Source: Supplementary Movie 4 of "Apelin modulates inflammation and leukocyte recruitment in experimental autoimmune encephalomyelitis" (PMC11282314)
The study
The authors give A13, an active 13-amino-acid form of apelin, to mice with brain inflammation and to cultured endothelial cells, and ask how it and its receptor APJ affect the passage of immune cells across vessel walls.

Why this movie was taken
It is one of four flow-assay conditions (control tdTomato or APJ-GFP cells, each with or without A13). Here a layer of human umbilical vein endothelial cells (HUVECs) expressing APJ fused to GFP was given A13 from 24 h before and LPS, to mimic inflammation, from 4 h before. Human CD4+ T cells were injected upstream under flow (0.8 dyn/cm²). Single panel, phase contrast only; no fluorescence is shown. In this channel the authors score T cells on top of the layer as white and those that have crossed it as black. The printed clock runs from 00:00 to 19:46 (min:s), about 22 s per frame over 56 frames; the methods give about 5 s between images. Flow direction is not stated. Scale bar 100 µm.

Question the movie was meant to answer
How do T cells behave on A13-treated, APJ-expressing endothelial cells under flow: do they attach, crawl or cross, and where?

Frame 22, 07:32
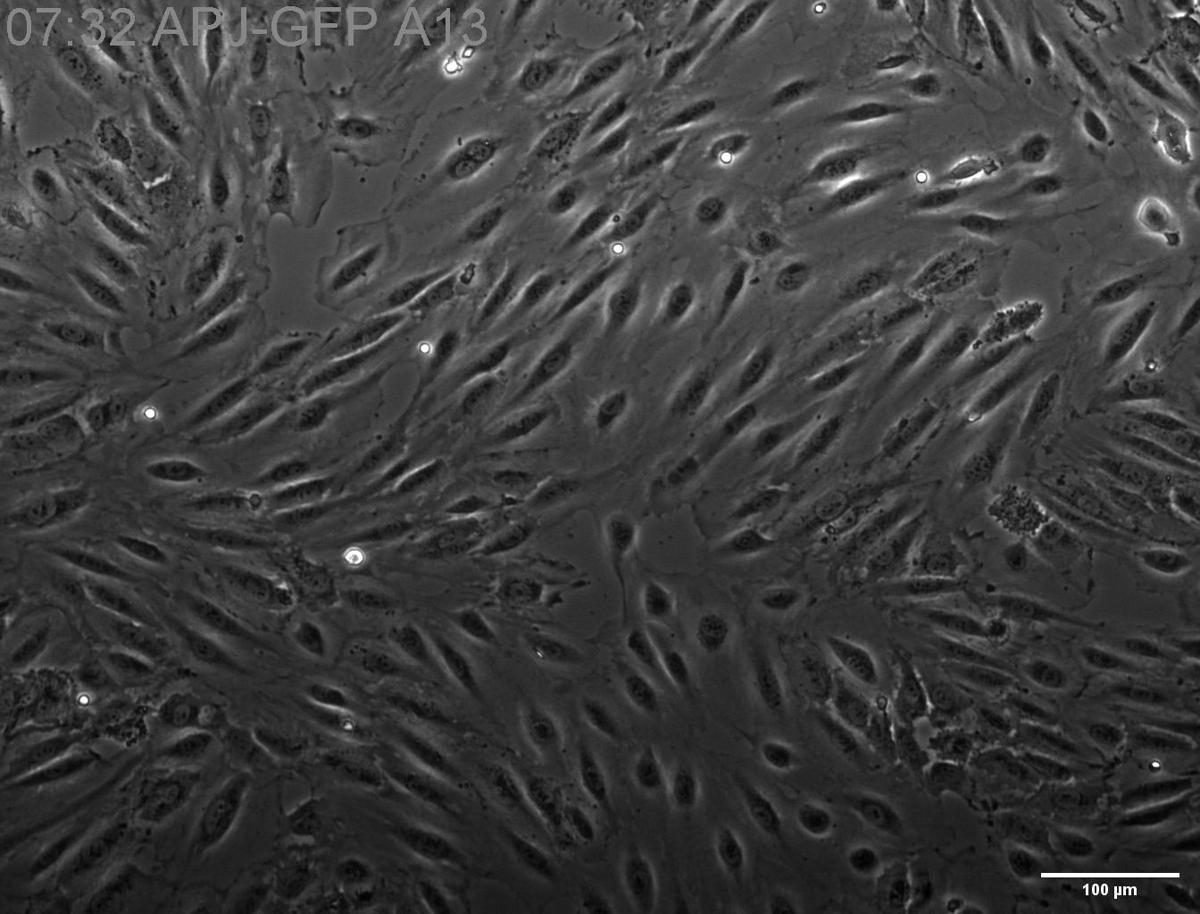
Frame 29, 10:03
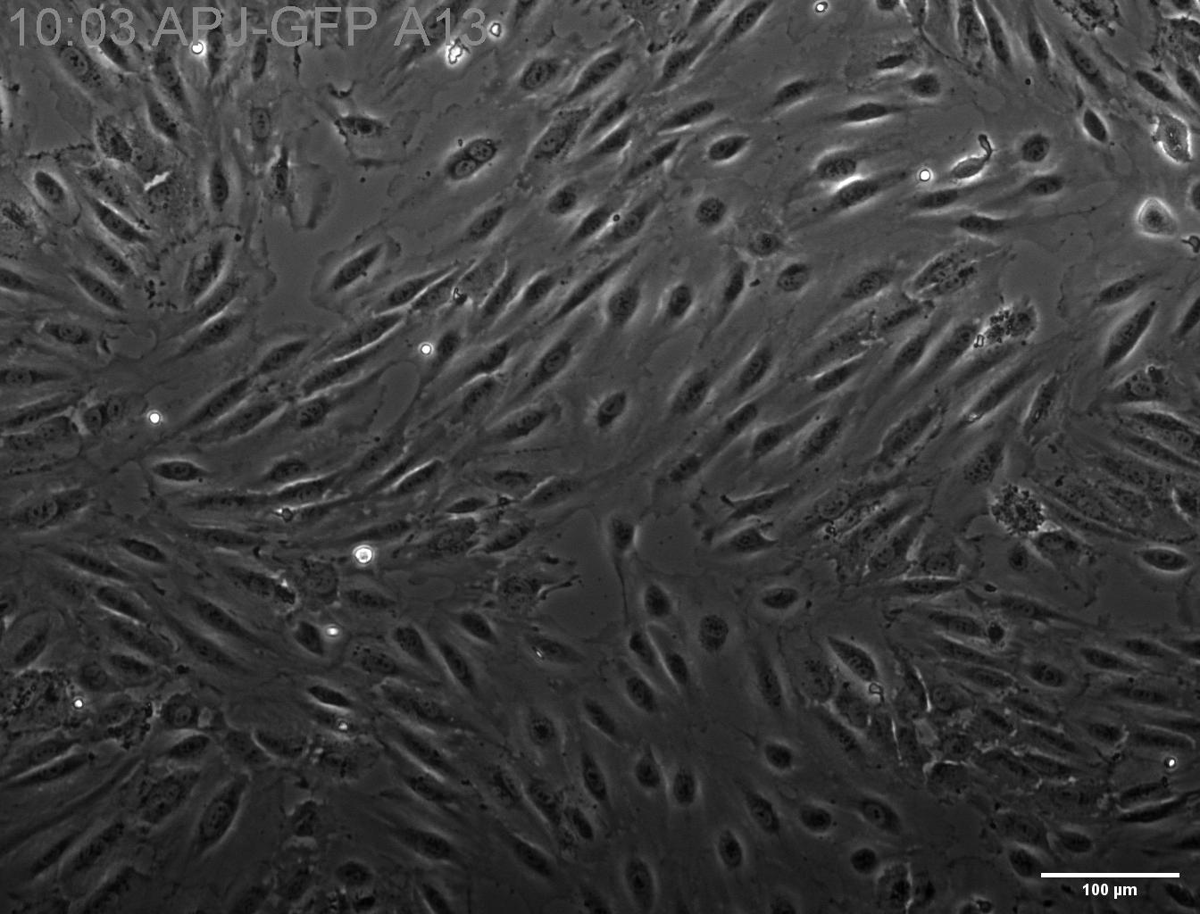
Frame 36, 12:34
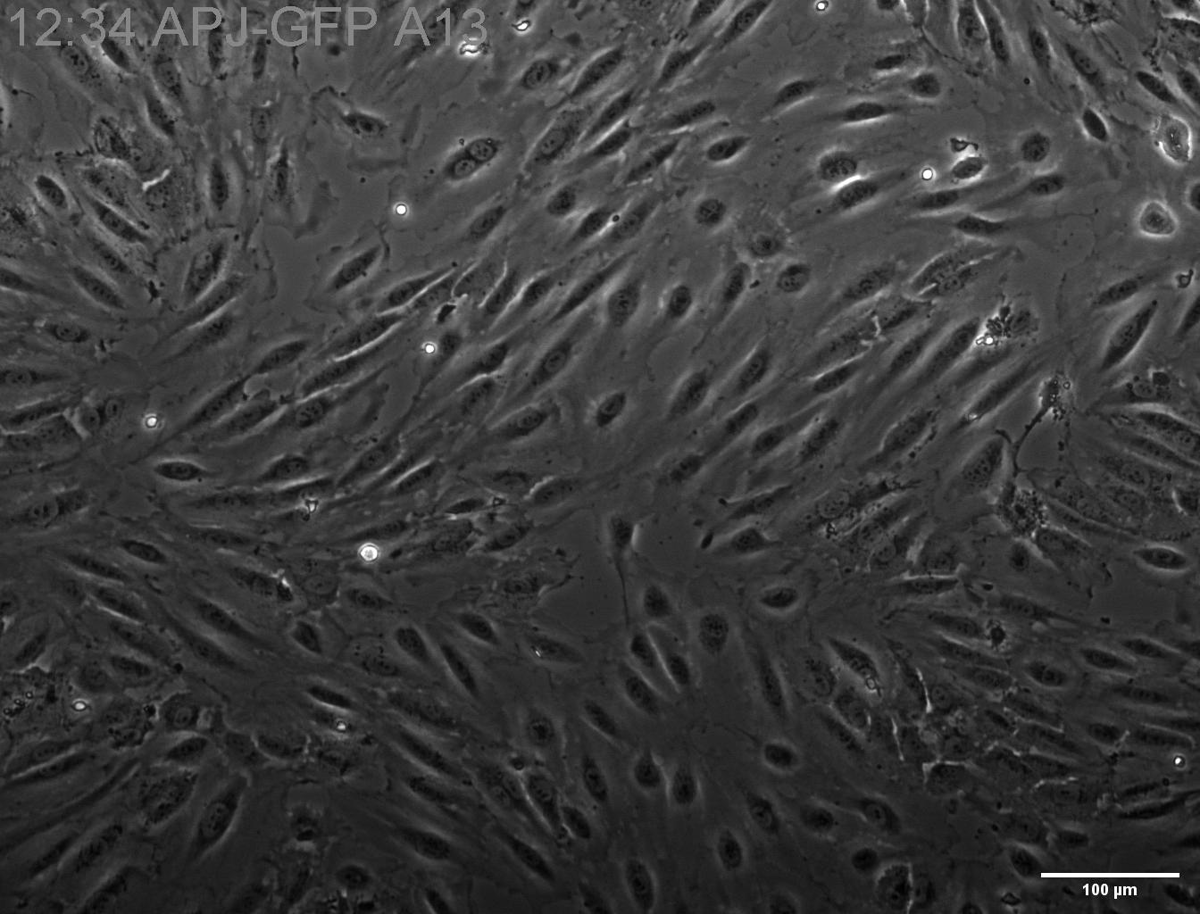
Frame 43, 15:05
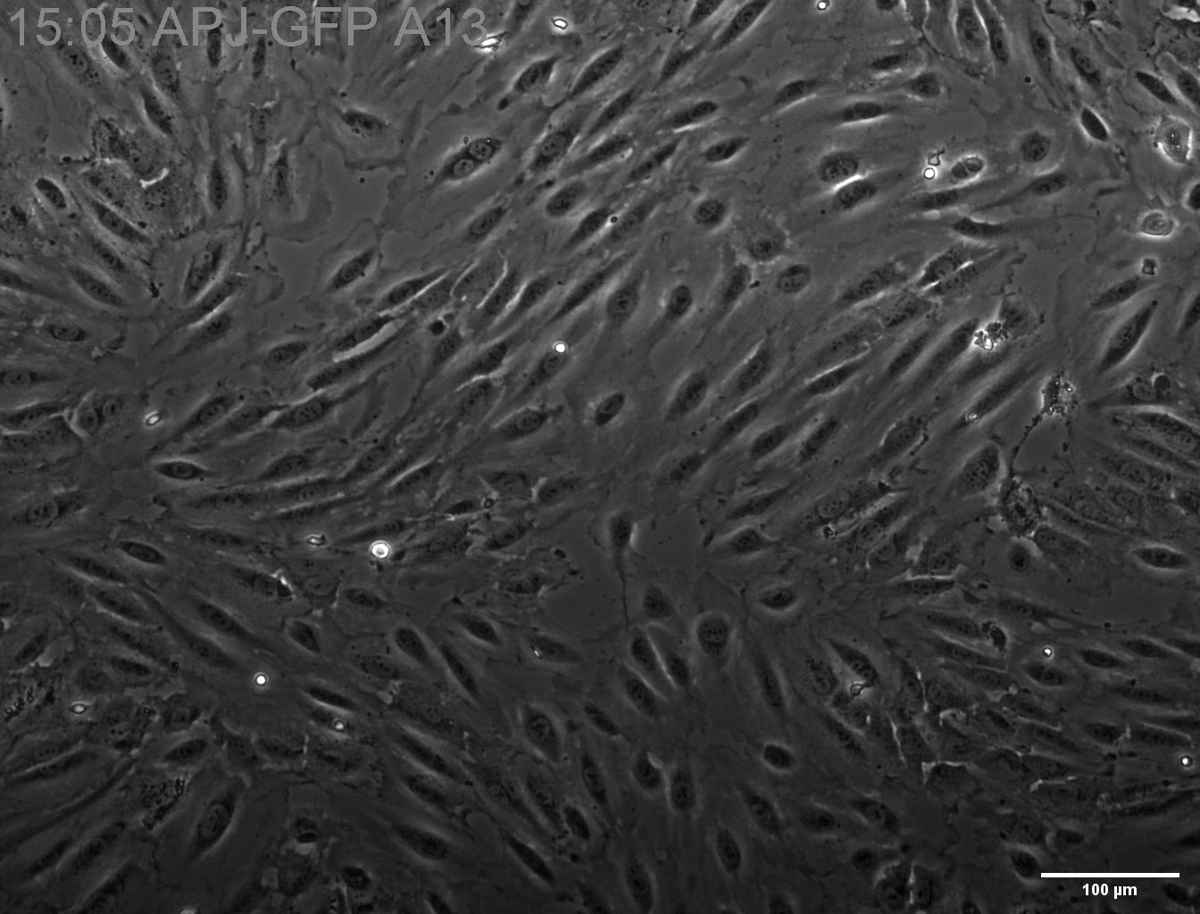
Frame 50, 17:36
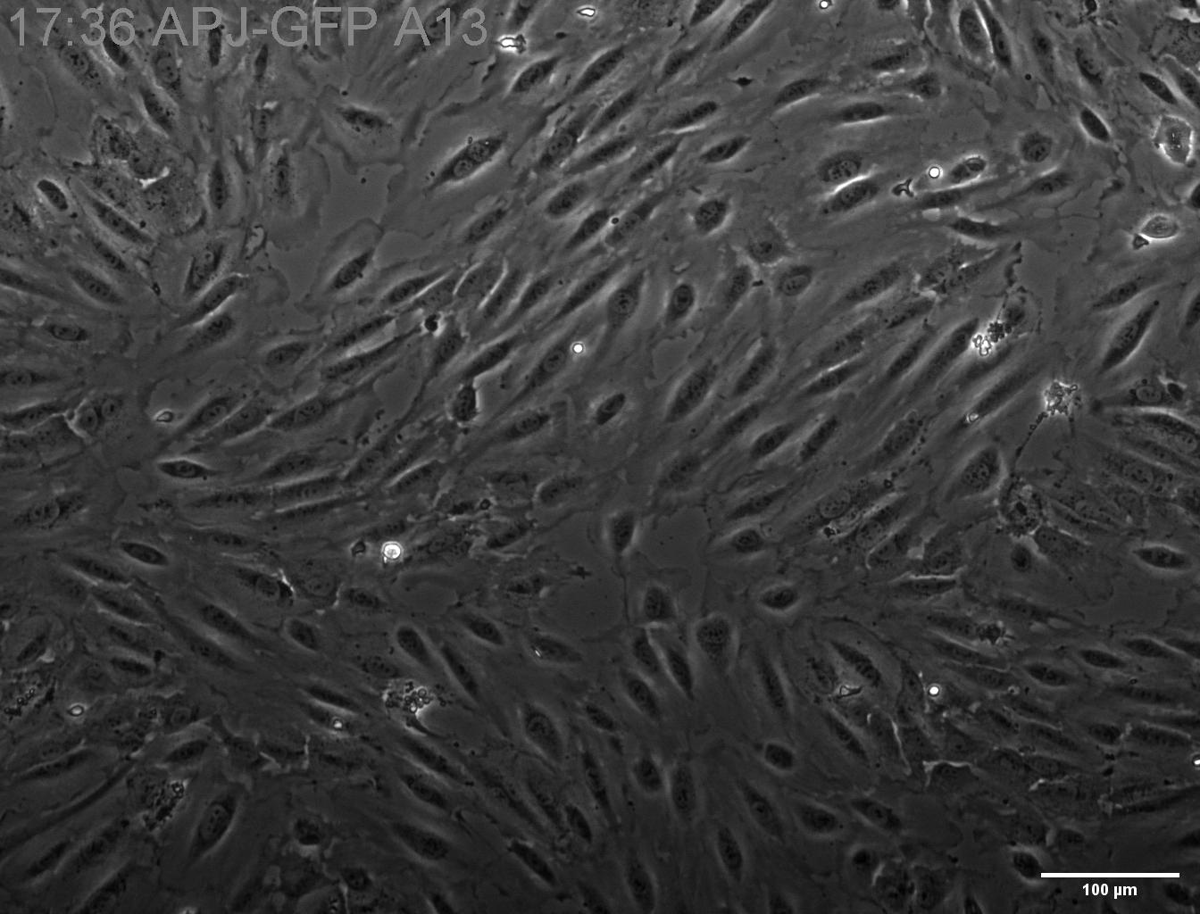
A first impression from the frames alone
A T cell stays anchored by its tail for minutes, bends upstream, then frees itself and crawls upstream. The cell extends a thin dark process across the flow (08:59-10:25). The process curves upstream at 11:08, and by 11:51 the cell body lies at its free, upstream end while a thin tail still links it to the HUVEC tip. Once free, the cell crawls mainly upstream. Flow alone should sweep a tethered free end downstream. Inference: the front pulled actively while the anchored tail lay on the downstream side and may have set the cell's direction, as in proposals that a T-cell tail acts like a wind vane. The long anchoring also raises slow integrin release at the rear, or a strong endothelial docking site on a stressed cell.

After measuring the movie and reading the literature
T cell stuck by tail turns against flow
One T cell, held by its tail to the tip of a shrunken vessel-lining cell for over three minutes, turned its front against the flow while still held, then let go and crawled roughly that way; whether the tail steered it is untested.

What is not tested comes first. Whether the held tail steered the cell would need flow reversal, labels, or many such cells; the movies allow none of these, and I found only two T cells leaving a rounded endothelial tip by a neck.

What is seen: one CD4 T cell settles on the pointed end of a shrunken, bright-rimmed endothelial cell about three minutes into the movie, stays round for about three more, then spreads off the tip. From about frame 24 to frame 34, some 3.6 minutes, a narrow neck holds it there. The "thin dark process" of the first reader is mainly the whole stretched T cell. It reaches across the flow, its front curls left at frames 31-33, at frame 34 a thin tail still reaches the tip, and at 35-36 it is free. Flow direction is not stated, but 13 of 14 loosely held round cells with a clear horizontal shift creep right, so left is upstream. Jitter is about a pixel. Afterwards the cell moves at about 10 µm/min, ending 37° off upstream (hand-read positions).

Active pulling by the front is a fair inference, since flow would drag a tethered end right. The tail as guide is not supported: the front turned before release. In both neck-forming cells the first heading was away from the tail, as in any crawling cell, but one of the two went downstream. Another cell in this movie also moved downstream behind a tail pointing upstream. The published wind vane uses a detached, raised tail, which this cell did not have during the turn.

One measurement also speaks against the simple known account. CD4 T cells on inflamed HUVECs are reported to crawl upstream at first, later more randomly, but rough automatic tracks of mobile, mostly non-rounded objects in all four movies split evenly, 18 left and 18 right. The rule was chosen afterwards and the tracks are imperfect, yet this cell's heading may simply be chance.

The stretched, held, then freed rear has a close precedent in T cells that cannot turn over LFA-1 adhesions. The source paper's text, Fig. 5 and supplements, as searched, give adhesion, crawling distance and crossing route, and nothing found on direction or tails. The exact sequence was not seen in the three other movies, which I sampled rather than searched in full.

What is left is one unlabelled instance of a held rear with an upstream-turning front. The original 5 s images with the DiD channel, scoring every neck-forming T cell, would test it.

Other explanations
1) Held tail set the later direction, about 10%. For: in 2 of 2 neck-forming cells the first heading was away from the tail. Against: this is true of any crawling cell; in the main cell the front turned at frames 31-33, before release at 34-36; n = 2.
2) Free-tail wind vane (flow swings a raised tail), under 5%. Against: the rear was held during the turn; 2 cells in the same movie moved downstream with tails upstream (second HUVEC-tip cell, frames 24-28; cell starting x230 y487, +125 px by frame 50).
3) Heading upstream by chance, about 50% as an account of direction alone (compatible with the best explanation). For: the 18/18 split.
4) The neck is partly endothelial membrane or a retraction fibre, about 15%. For: no label, and its base merges with the HUVEC tip. Against: after frame 35 a tail stays with the T cell and travels with it.
5) The cell was crossing, leaving an elongated tail, about 10%. For: it turns dark, which the authors score as crossed. Against: bright halo, paler body at frames 42-45, and it skirts a round cell. Not settled by phase contrast.
6) Flow right to left, about 3%; drift or splice, about 1%.

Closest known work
PMC6527389 (opened), the nearest: CD4 T cells on TNF-activated HUVECs under flow crawl upstream first, then more randomly; on ICAM-1 they start before clear polarity, set against uropod-only steering. Same: cells, HUVEC, crawling against flow. Differs: no tethered-tail case in the passages read.
PMC2994845 (opened): calpain block keeps the T cell rear attached on ICAM-1; the cell elongates until tension frees it. Same: held, stretched, released. Differs: drug-treated, purified ICAM-1.
PMC10651737 (opened): review; the wind vane needs a detached, raised uropod, and an adherent uropod hampers it and favours downstream movement. Differs: here the rear was held while the front pointed upstream.
PMC8058417 (opened): integrin adhesiveness maps by bead assay, not on HUVECs.
PMC10431918 and PMC13694715 (abstracts only): delayed uropod detachment during extravasation.
Valignat 2014, the original wind-vane paper, was not opened.
Left as new: one instance of an adherent rear together with an upstream-turning front on endothelium.

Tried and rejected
First looked at another bright-rimmed HUVEC (about x1155, y211): similar landing and neck, but leaving downstream; kept as comparison. Automatic tracks over four movies: all moving objects give left/right 14/10 (main), 10/21, 10/20, 10/18, but these mix crawlers with rounded cells carried by flow and endothelial edges; the post hoc non-rounded subset gives 18/18. Tracks were checked by eye only for selected cells, so these are rough; they did recover the target (frames 13-46, dx -59 px). A check gave no output. Registration excluded drift.

